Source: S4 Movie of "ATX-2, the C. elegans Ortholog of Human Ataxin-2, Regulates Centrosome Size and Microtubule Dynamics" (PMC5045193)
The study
The authors ask what ATX-2, the worm version of human Ataxin-2, does in the first cell divisions of the C. elegans embryo and how it relates to its binding partner SZY-20 and the centriole kinase ZYG-1. They use RNAi, mutants, antibody staining and live imaging.

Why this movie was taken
To follow ATX-2 in a living embryo and compare it with antibody staining of the endogenous protein. The embryo comes from a transgenic strain expressing ATX-2 fused to GFP and 3xFLAG; no RNAi or other treatment is mentioned. There are two panels, which appear to show the same embryo: left, a transmitted-light view (it looks like DIC); right, the fluorescence in grey, where brighter means more ATX-2-GFP. The label ATX-2-GFP is printed at top left. Frames are 2 min apart (23 frames, played at 3 per second); no clock is printed. Scale bar 5 µm.

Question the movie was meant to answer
Where is ATX-2-GFP in the early embryo, and does its distribution change over time?

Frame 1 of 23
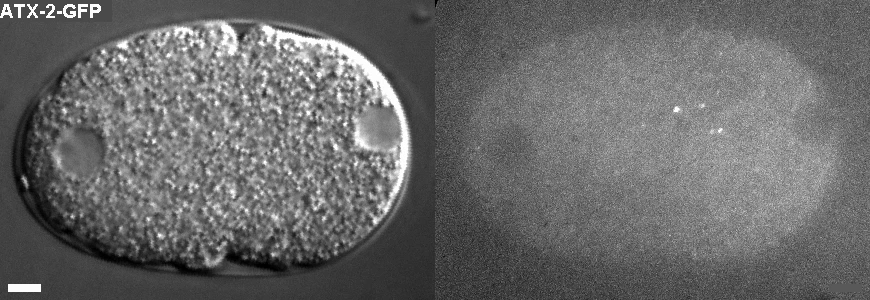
This is a one-cell C. elegans embryo between fertilisation and first mitosis, with the egg and sperm genomes still in separate pronuclei. The sperm supplies the centrioles, whose centrosomes help to polarise the zygote, bring the pronuclei together and build the first spindle. Centriole duplication depends on the kinase ZYG-1. ATX-2 is an RNA-binding protein, and its binding partner SZY-20 is known to restrain ZYG-1 at centrosomes, so the question is whether ATX-2 sits at centrosomes, in the cytoplasm or elsewhere, and whether that changes through the cell cycle.

The zygote is now at pseudocleavage: the actomyosin cortex pinches inward on both flanks, a transient ingression that does not divide the cell. The pronuclei exclude yolk granules and lie at opposite ends. The one pressed against the cortex is probably paternal, marking the posterior, and the other maternal.

ATX-2-GFP is faint and spread through the cytoplasm, without a clear anterior–posterior bias. It is lower in the pronuclei, most clearly the presumed maternal one, so the protein appears mainly cytoplasmic. A few bright puncta lie well away from both pronuclei; they could be ATX-2-containing granules or autofluorescent bodies, and their position argues against centrosomes, which at this stage accompany the paternal pronucleus.

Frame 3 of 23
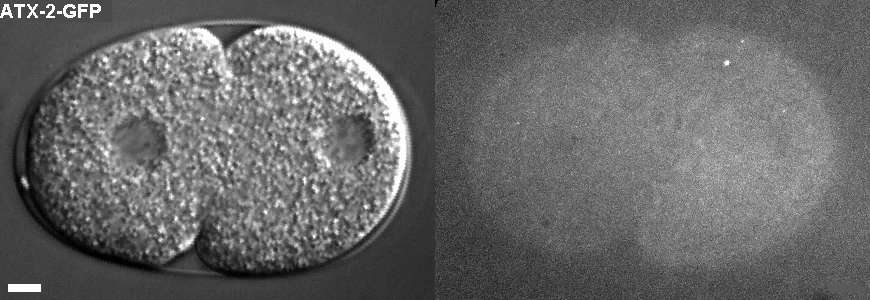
The zygote has begun pronuclear migration while pseudocleavage approaches full strength. The presumed maternal pronucleus travels roughly 9 µm toward the middle, faster in the second 2 min. The presumed paternal one leaves the posterior cortex only in that second step. From other work, dynein draws the maternal pronucleus along microtubules of the sperm asters, which also help to move the paternal pronucleus inward. The actomyosin furrow deepens on both flanks, but the pronuclei have not met, so this is not cytokinesis. Both pronuclei turn from smooth to mottled inside, probably because chromosomes are condensing in prophase.

ATX-2-GFP stays diffuse in the cytoplasm, with no focus beside the paternal pronucleus where centrosomes should be. Its exclusion from the maternal pronucleus is harder to see, perhaps owing to focus. On the flank that furrowed first, the cytoplasm just behind the furrow becomes about 30–40% brighter than that just ahead of it; the other flank shows no such step. A one-sided difference does not look like anterior–posterior segregation and more probably reflects local cell thickness or focus beside the fold. The puncta change position and number, so they are mobile bodies, probably carried by cytoplasmic flow and drifting through the focal plane.

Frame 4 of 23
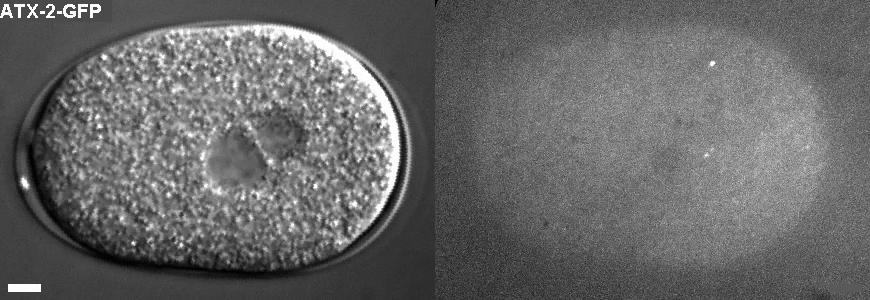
The pronuclei have met and the pseudocleavage furrow has relaxed completely, leaving a smooth, undivided cortex. Within 2 min the maternal pronucleus travels roughly 15 µm, faster than before, and the paternal one about 11 µm. They now press together along a flattened contact, posterior of the embryo's middle. The maternal acceleration fits capture by sperm-aster microtubules, on which dynein would reel it toward the centrosomes. Furrow loss probably reflects declining actomyosin contractility and confirms that the ingression was not cytokinesis. The next step known from other work is centration and rotation of the joined pronuclei with their centrosomes.

ATX-2-GFP remains diffuse and cytoplasmic. It is clearly dimmer over the larger, maternal pronucleus, but no dimming is resolved over the paternal one, which may lie slightly out of focus. The one-sided posterior step fades with the furrow, which supports a link to the fold itself; the illumination is also stronger toward the posterior. One punctum now lies near the lower end of the pronuclear contact, close to where a centrosome could sit. With no matching partner, and another punctum near the cortex, it is more probably a passing granule.

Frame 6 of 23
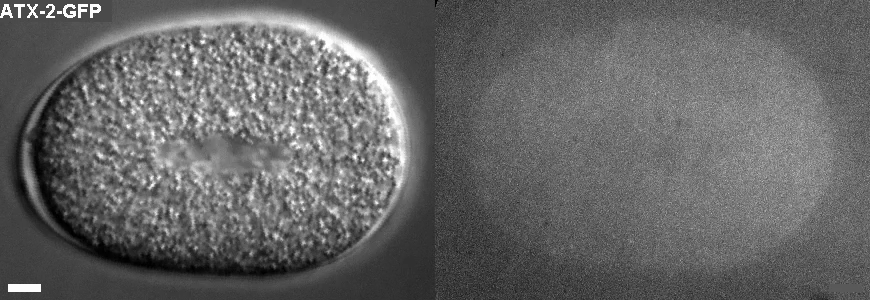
The zygote centres its pronuclei, turns them and enters mitosis. In the first 2 min the joined pair moves about 6 µm anteriorly to the embryo's middle, while its contact plane swings toward the long axis. From other work, dynein pulling on astral microtubules drives both movements, setting the axis of the first division. By the second step the pronuclear outlines are gone, and a yolk-free spindle with its polar regions, roughly 20 µm long, lies along that axis. It is still central with no visible chromosome separation, so this is probably prometaphase or metaphase.

ATX-2-GFP remains diffuse, with no focus at either spindle pole even as the centrosomes should be enlarging. The dim patch keeps its place over the maternal pronucleus in the first step, then shrinks to a weak dip over the spindle, as expected if cytoplasmic protein mixes in once the envelopes open. The whole embryo also dims by about a seventh in that second step, while the focus of the transmitted view shifts, so this need not be protein loss. The punctum near the pronuclear contact disappears first, then the cortical one, perhaps by leaving focus; this supports passing granules.

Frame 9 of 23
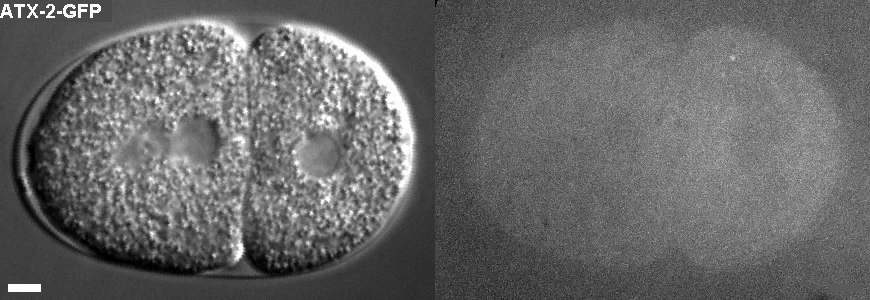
The zygote completes its first, asymmetric division, making a larger anterior AB cell and a smaller posterior P1. Within 2 min the spindle poles lie about 24 µm apart, displaced posteriorly, and the actomyosin furrow cuts in from both flanks. A boundary spans the embryo by the next step. Stronger posterior cortical pulling, known from other work, probably offsets the spindle. It also fits P1's yolk-free centrosomal zone, which flattens briefly into a transverse disc while AB's stays rounder. Telophase nuclei then enlarge into smooth spheres about 7 µm wide; P1's moves roughly 5 µm from the boundary, probably drawn toward its centrosomes.

Both daughters inherit diffuse, cytoplasmic ATX-2-GFP, with P1 at most slightly brighter. No focus marks the centrosomal zones, even where the posterior disc shows their place. A faint dimming near P1's nucleus hints at nuclear exclusion. One punctum lies near the furrow tip, then one near P1's cortex; these could be the same drifting granule.

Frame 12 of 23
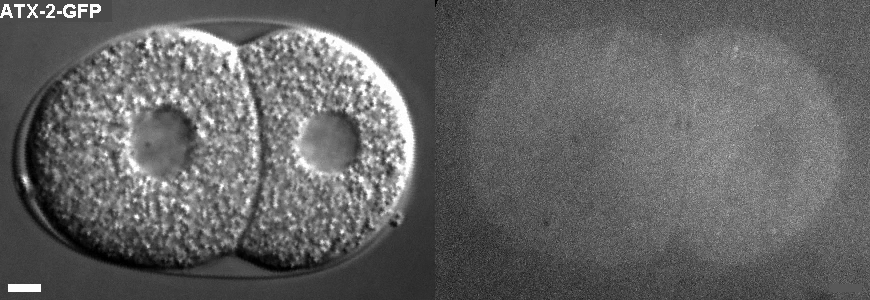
AB and P1 are passing through a short interphase. Both nuclei grow: AB's swells from about 7 to 10 µm and P1's to about 9 µm, probably as nuclear import expands them and DNA replicates. AB's nucleus moves roughly 6 µm anteriorly in the first 4 min, into the yolk-free centrosomal zone beside it, then stops. It is probably drawn to its centrosomes by dynein on microtubules. P1's nucleus moves only about 2 µm. The AB–P1 contact, nearly straight at first, ends bowed into P1, suggesting that AB has higher cortical tension or pressure. Both nuclear outlines remain clear, so neither cell has entered visible prometaphase.

ATX-2-GFP stays diffuse in both cells, without a perinuclear focus, and is now about 20–25% lower over both nuclei than in nearby cytoplasm. AB's dim area shifts anteriorly with its nucleus, favouring genuine nuclear depletion over a fixed shadow. P1's punctum stays near the cortex, away from the nucleus, in the first two exposures, so it is unlikely to be a centrosome and is less mobile than the earlier puncta. The last fluorescence image repeats the one before it, so it adds no further evidence about ATX-2.

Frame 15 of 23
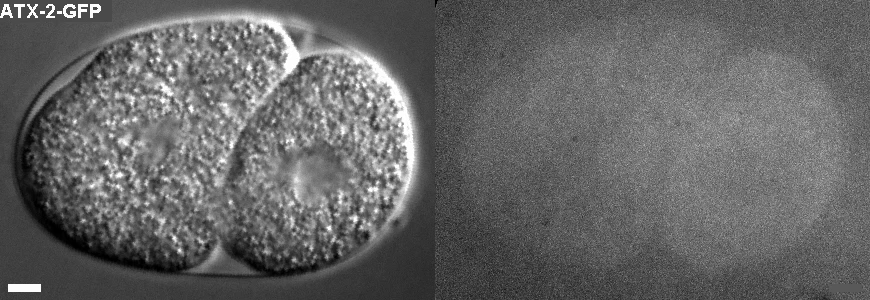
AB enters mitosis ahead of P1. The transmitted view of the first step repeats the preceding image, so it says nothing about how long interphase lasted. In the next view AB's nucleus has lost its smooth outline, marking nuclear envelope breakdown, while P1's remains intact. Two minutes later AB is stretched obliquely. One end has slid posteriorly over P1, tilting their contact and pushing P1 and its nucleus aside. AB is probably in anaphase, its transverse spindle skewing as it elongates inside the rigid eggshell; no furrow has yet cut it. In other work, this skew places ABp dorsally. P1's nucleus now blurs, with a yolk-free centrosomal zone on its anterior side, consistent with late prophase or envelope breakdown. Known causes of this lag of roughly 2 min include AB's PLK-1 enrichment and P1's stronger CHK-1 checkpoint (PMC7859328).

ATX-2-GFP stays diffuse, slightly brighter in P1. P1's nuclear dimming lasts while its envelope is intact, then weakens, perhaps as cytoplasmic protein mixes in. AB's dimming is still present when its outline first breaks and weakens only in the next step. A punctum appears in AB about 10 µm from the nuclear centre, and P1 briefly shows two near its cortex; by the end all are gone. None forms a pair at spindle poles.

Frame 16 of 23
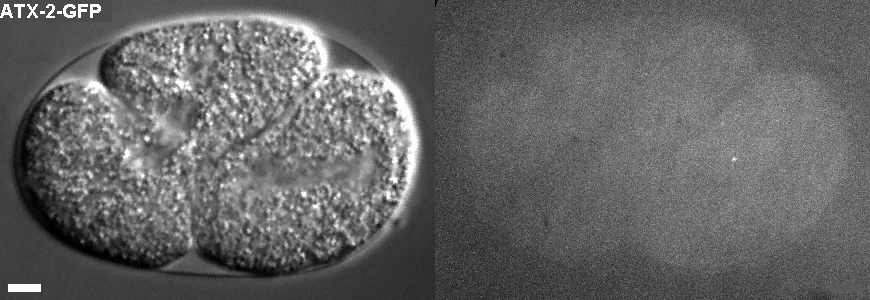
AB is now in cytokinesis, splitting into an anterior cell, ABa, and ABp, which lies above P1 and is presumably dorsal. This confirms that AB's stretching was mitotic elongation. A deep actomyosin furrow enters from AB's free surface toward a yolk-free region, probably the late spindle with re-forming nuclei; whether the cut is complete is unclear. Crowding inside the eggshell leaves both daughters touching P1.

P1 enters mitosis within the same 2 min: its nuclear outline is gone, replaced by a yolk-free spindle and pole region about 20 µm long, lying along the embryo's long axis. Its posterior end flattens transversely, suggesting cortical pulling and perhaps early anaphase, but no furrow is visible. In other work, rotation of P1's centrosomes sets this axis.

ATX-2-GFP remains diffuse, still slightly brighter in P1, with no paired polar foci. One bright punctum appears beside P1's mid-spindle, roughly 8–10 µm from either pole, so it is probably a granule rather than a centrosome.

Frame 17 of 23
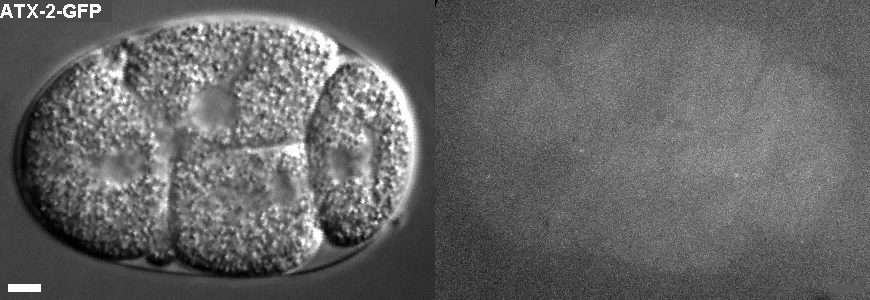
P1 has finished its division within 2 min, bringing the embryo to four cells: ABa, ABp, EMS and P2. A new boundary crosses P1's former spindle, leaving P2 narrower (about 14 µm along the embryo's axis, against 20 µm for EMS). This unequal split fits the posterior polar flattening seen earlier and supports a spindle pulled off-centre. AB's cytokinesis now looks complete, since ABa and ABp each have their own yolk-free nuclear region; ABp's is a smooth sphere about 6–7 µm wide, so its nuclear envelope has probably re-formed. ABp's contact with EMS has straightened, consistent with cells settling into the diamond packing imposed by the eggshell.

All four cells inherit ATX-2-GFP across their cytoplasm, without paired centrosomal foci. Dim patches already lie over the ABa and ABp nuclei, while EMS and P2, which divided later, show none that is clear. This order fits ATX-2 being kept out as each nucleus re-forms. The P1 mid-spindle punctum, or a similar one, now lies beside the EMS–P2 boundary, and a fainter one lies near the ABa–ABp contact. Both could be midbody-associated, but without a midbody marker, granules remain equally plausible.

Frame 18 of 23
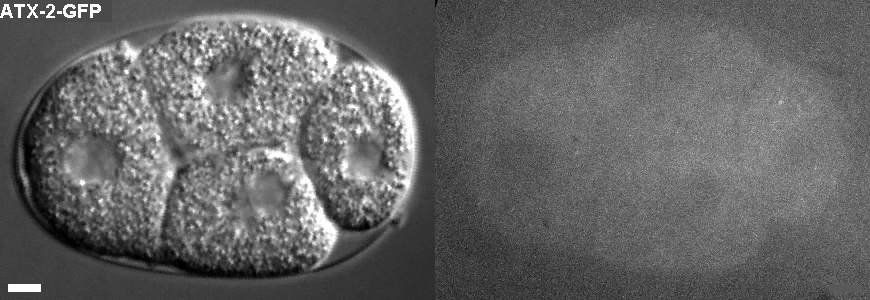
All four cells have left mitosis and are in early interphase. EMS and P2, whose yolk-free zones were still irregular 2 min ago, now have rounded nuclei about 6–7 µm wide. ABa's nucleus has expanded and moved about 4 µm anteriorly, and ABp's a similar distance toward its outer cortex. As after the first division, each sister nucleus withdraws from the new boundary, probably drawn to its centrosome by dynein.

The cells also repack: EMS bulges up into ABp and beneath P2, P2 rounds up, and their boundary tilts. Relaxing cortical tension after cytokinesis, adhesion and the eggshell's confinement probably produce this. ABp touches P2 while ABa does not, the contact that in other work carries Notch signalling.

ATX-2-GFP stays diffuse and cytoplasmic. EMS's newly rounded nucleus now joins ABa's and ABp's as a dim patch, while P2's smaller nucleus is at most faintly dim, so depletion appears cell by cell as nuclei round up. Both puncta near the new boundaries are gone, weakening the midbody idea; another lies in P2 about 9 µm from its nucleus, again with no pair.

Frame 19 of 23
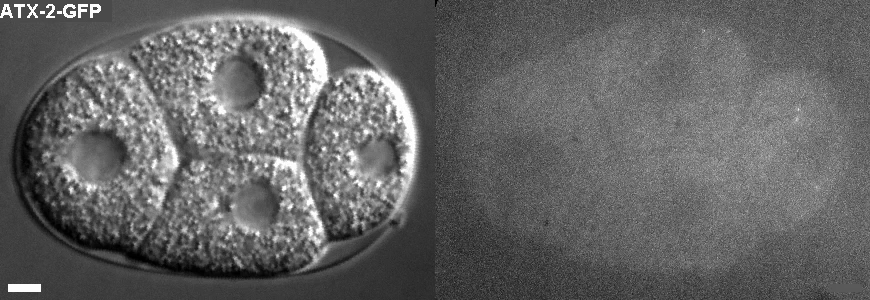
The four cells remain in interphase, and their nuclei grow as they probably import protein and begin replicating DNA. ABa's and ABp's nuclei reach about 8 µm, EMS's about 7 µm and P2's about 6 µm, so the AB daughters seem further along, as expected from AB's earlier division. All four nuclei are now smooth spheres. EMS's nucleus moves about 2 µm away from P2 and ABp, while P2's shifts about 2 µm posteriorly.

The cells settle into a tighter diamond. EMS spreads anteriorly under ABa, its contacts with ABp and P2 straighten, and P2 flattens against its neighbours, probably as adhesion and cortical tension rebalance inside the eggshell.

ATX-2-GFP stays diffuse, with dim patches of similar depth, about 30%, over the ABa, ABp and EMS nuclei and a weaker one over P2's, supporting nuclear depletion. P2 now contains two puncta about 1.5 µm apart and several micrometres from its nuclear edge, plus a fainter one on the opposite side of the nucleus. They could be RNA granules, perhaps P granules, but no marker tests this, and their number and uneven spacing argue against centrosomes.

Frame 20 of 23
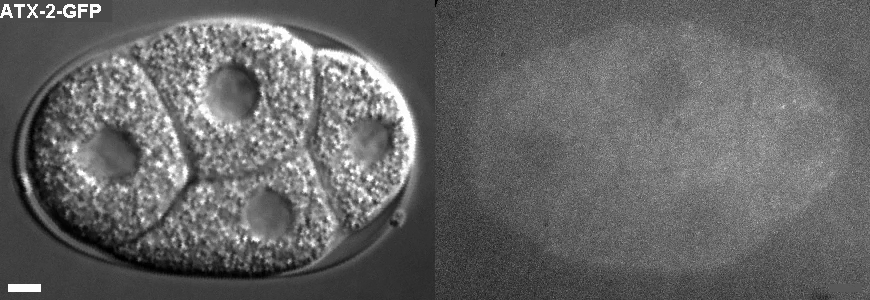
P2 and its neighbours continue to repack during interphase. P2 spreads along ABp, moving the outer end of their contact about 4–5 µm toward the eggshell and narrowing the gap there. That contact straightens and lengthens by about 2 µm, while ABp extends down between ABa and EMS and their boundaries tilt. Adhesion gaining over cortical tension within the rigid shell probably drives this. A longer ABp–P2 contact would enlarge the area for the Notch signalling known from other work.

All four nuclei remain intact. ABa's and ABp's move about 2 µm inward, EMS's nearly 3 µm back toward P2, and P2's about 3 µm toward its spreading side, so the earlier withdrawal from new boundaries has ended. Microtubule-based recentring or cell-shape change could explain this. ABa's nucleus now tapers slightly, perhaps under centrosomal pulling.

ATX-2-GFP remains diffuse and is now depleted over all four nuclei, P2's included. P2's puncta, now fainter, shift roughly with its nucleus, suggesting bulk cytoplasmic movement; they still lie off the nuclear edge.

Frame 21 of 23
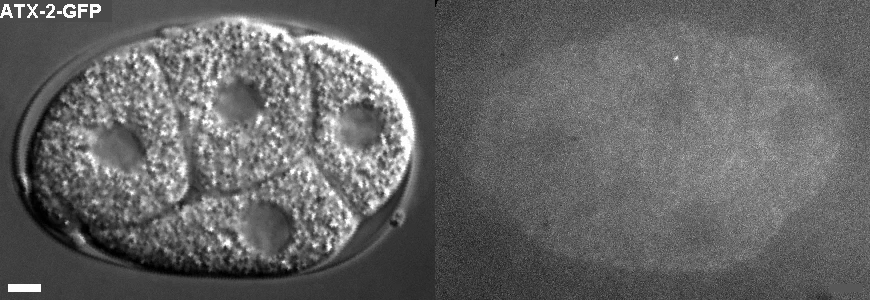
The four cells are still in interphase or early prophase and keep repacking, with EMS spreading at both ends. Its ventral lobe pushes about 7 µm further beneath ABa, and its other end advances about 4 µm beneath P2, tilting that contact. P2 slides the opposite way, its outer tip creeping 3–4 µm further over ABp. ABp, squeezed between ABa and P2, extends inward, lengthening its contact with ABa from roughly 19 to 23 µm. Adhesion and cortical tension within the shell probably drive this.

P2's nucleus shifts about 3 µm toward ABp and the outer surface, and EMS's about 2 µm the other way, probably carried with their cells. ABa's and ABp's nuclei look slightly angular, perhaps deformed by centrosomes before mitosis, but their envelopes persist.

ATX-2-GFP remains cytoplasmic, and dim patches persist over all four nuclei, deepening over EMS's to about 40% and moving with it, which strengthens nuclear depletion. P2's puncta are gone. One bright punctum appears in ABp, 2–3 µm from the nuclear edge; with no partner, it is more probably a granule than a centrosome.

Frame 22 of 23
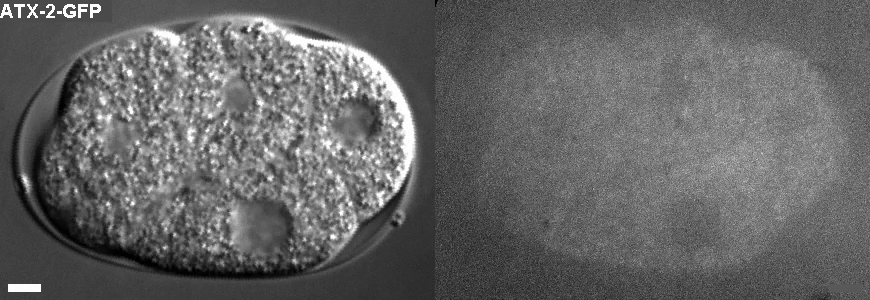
ABa and ABp are probably entering mitosis together, ahead of EMS and P2. Within 2 min their angular nuclei, roughly 7–8 µm wide, give way to irregular clear patches of about 4–6 µm that yolk granules now invade, which fits nuclear envelope breakdown. In other work, both AB daughters divide with spindles set mainly across the left–right axis, so here they would be seen nearly end-on, leaving only a small clear zone. ABa also draws away from the anterior eggshell and the outer notch beside ABp sharpens, as expected of mitotic rounding. The inner contacts have become hazy, so a focal shift may contribute.

EMS's nucleus looks larger, about 9 µm, and squarer, perhaps approaching prophase, while P2's stays smaller and intact, matching P2's usual lag.

ATX-2-GFP remains cytoplasmic but looks more mottled. The dim patch over EMS's nucleus is the deepest, about half the nearby signal. ABa's has weakened to about 17%, while ABp's is less changed, so the link between depletion and an intact envelope is suggestive rather than clear here. ABp's bright punctum is gone. A blurrier, weaker patch borders ABp's clear zone, with a still fainter one about 5 µm away; both are close to the strength of the surrounding mottle, so they cannot be called paired centrosomal foci.

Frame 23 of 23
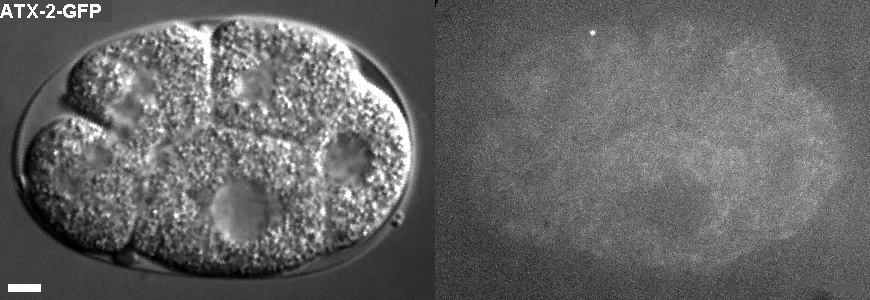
ABa is now in cytokinesis, which confirms that the AB daughters entered mitosis first. Its furrow cuts in from the anterior surface between two yolk-free zones about 12 µm apart, probably re-forming nuclei with their centrosomes. This corrects my end-on reading for ABa: its division must be substantially tilted into the view. ABp has expanded along the shell, moving its notch with P2 roughly 12 µm posteriorly and carrying P2's nucleus about 5 µm ventrally. ABp is probably dividing too, but shows one clear zone and no furrow, so its sister nuclei may lie at different depths. EMS's nucleus, about 9 µm wide and rounder, shifts about 4 µm anteriorly and dorsally; its envelope and P2's persist, so both cells still lag.

ATX-2-GFP ends cytoplasmic, but its texture is now clearly patchy, with many weak bright patches and no bright pair marking centrosomes. This could be ATX-2 gathering into small clusters, uneven exclusion by yolk, or a change of focus. The dim patch follows EMS's nucleus, at about 45% below its surroundings, favouring real depletion. A bright punctum lies near the outer cortex of ABa's upper daughter, about 10 µm from its clear zone and unpaired. No stable centrosomal focus was resolved in any division here.

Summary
The early embryo uses actomyosin to shape and divide its cells and microtubules, probably with dynein, to position nuclei and spindles. At 0–4 min the zygote undergoes pseudocleavage while its pronuclei begin migrating. They meet by 6 min, centre and turn, and their outlines are gone by 10 min as a spindle forms along the long axis. By 16 min the zygote has divided unequally into AB and P1. Their nuclei grow through a short interphase, then AB enters mitosis about 2 min before P1. AB is in cytokinesis at 30 min, P1 has divided by 32 min, and ABa, ABp, EMS and P2 pack into a diamond inside the eggshell. During interphase they widen some contacts and narrow others. At 42 min the AB daughters appear to enter mitosis, and by 44 min ABa is cleaving while EMS and P2 keep intact nuclei. ATX-2-GFP stays spread through the cytoplasm and is inherited by every cell. Each panel repeats one image in the two-cell stage (fluorescence at 22 min, transmitted light at 24 min), so later times may be 2 min too long.

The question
ATX-2-GFP is mainly cytoplasmic in all cells throughout. It is lower in nuclei, by about 20–50% in interphase (frames 1, 10–14, 19–23), and this depletion weakens in mitosis and returns as nuclei re-form, first in ABa and ABp, then in EMS and P2. Signal above background falls by about 30% by 30 min, with an abrupt step at 8–10 min, then partly recovers; the late cytoplasm becomes mottled. Focus, bleaching and real change in protein cannot be separated here. Posterior cells look slightly brighter at times, much of it uneven illumination, too weakly to show segregation. Bright puncta come and go, but never form a clear pair at spindle poles, even in P1's mitosis (frame 16); by contrast, GFP-ZYG-1 in another movie of the paper marks poles as two obvious spots. The movie answers the question partly: clearly for the bulk protein, not for small pools. The signal is faint and noisy, sampling is every 2 min and no centrosome marker is present, so weak or brief centrosomal ATX-2 cannot be excluded.

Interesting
ATX-2-GFP's nuclear depletion appears to depend on an intact envelope: the dim patch follows EMS's nucleus, and P1's is gone by its mitosis. AB's dimming outlasts the first loss of its outline, so mixing may be gradual. ATX-2 may be too large, or RNA-bound, to enter nuclei, or be exported. I am fairly sure of the depletion, less of its timing. Faster confocal imaging with a nuclear-envelope marker, and blocking export, would test this.

Isolated puncta drift and vanish, with a close pair in P2 at 36–38 min. They could be RNA granules, P granules or autofluorescent gut-granule precursors or debris; my confidence in any identity is low. Untagged embryos imaged identically and PGL-1 co-labelling would separate these.

Sister nuclei retreat from each new boundary, and in the four-cell embryo EMS's returns toward P2 by 38 min. This could reflect centrosome-led positioning followed by recentring, or movement with the reshaping cell. The movements are clear, the cause is not. Tubulin imaging with acute dynein inactivation or laser cutting of microtubules could distinguish them.

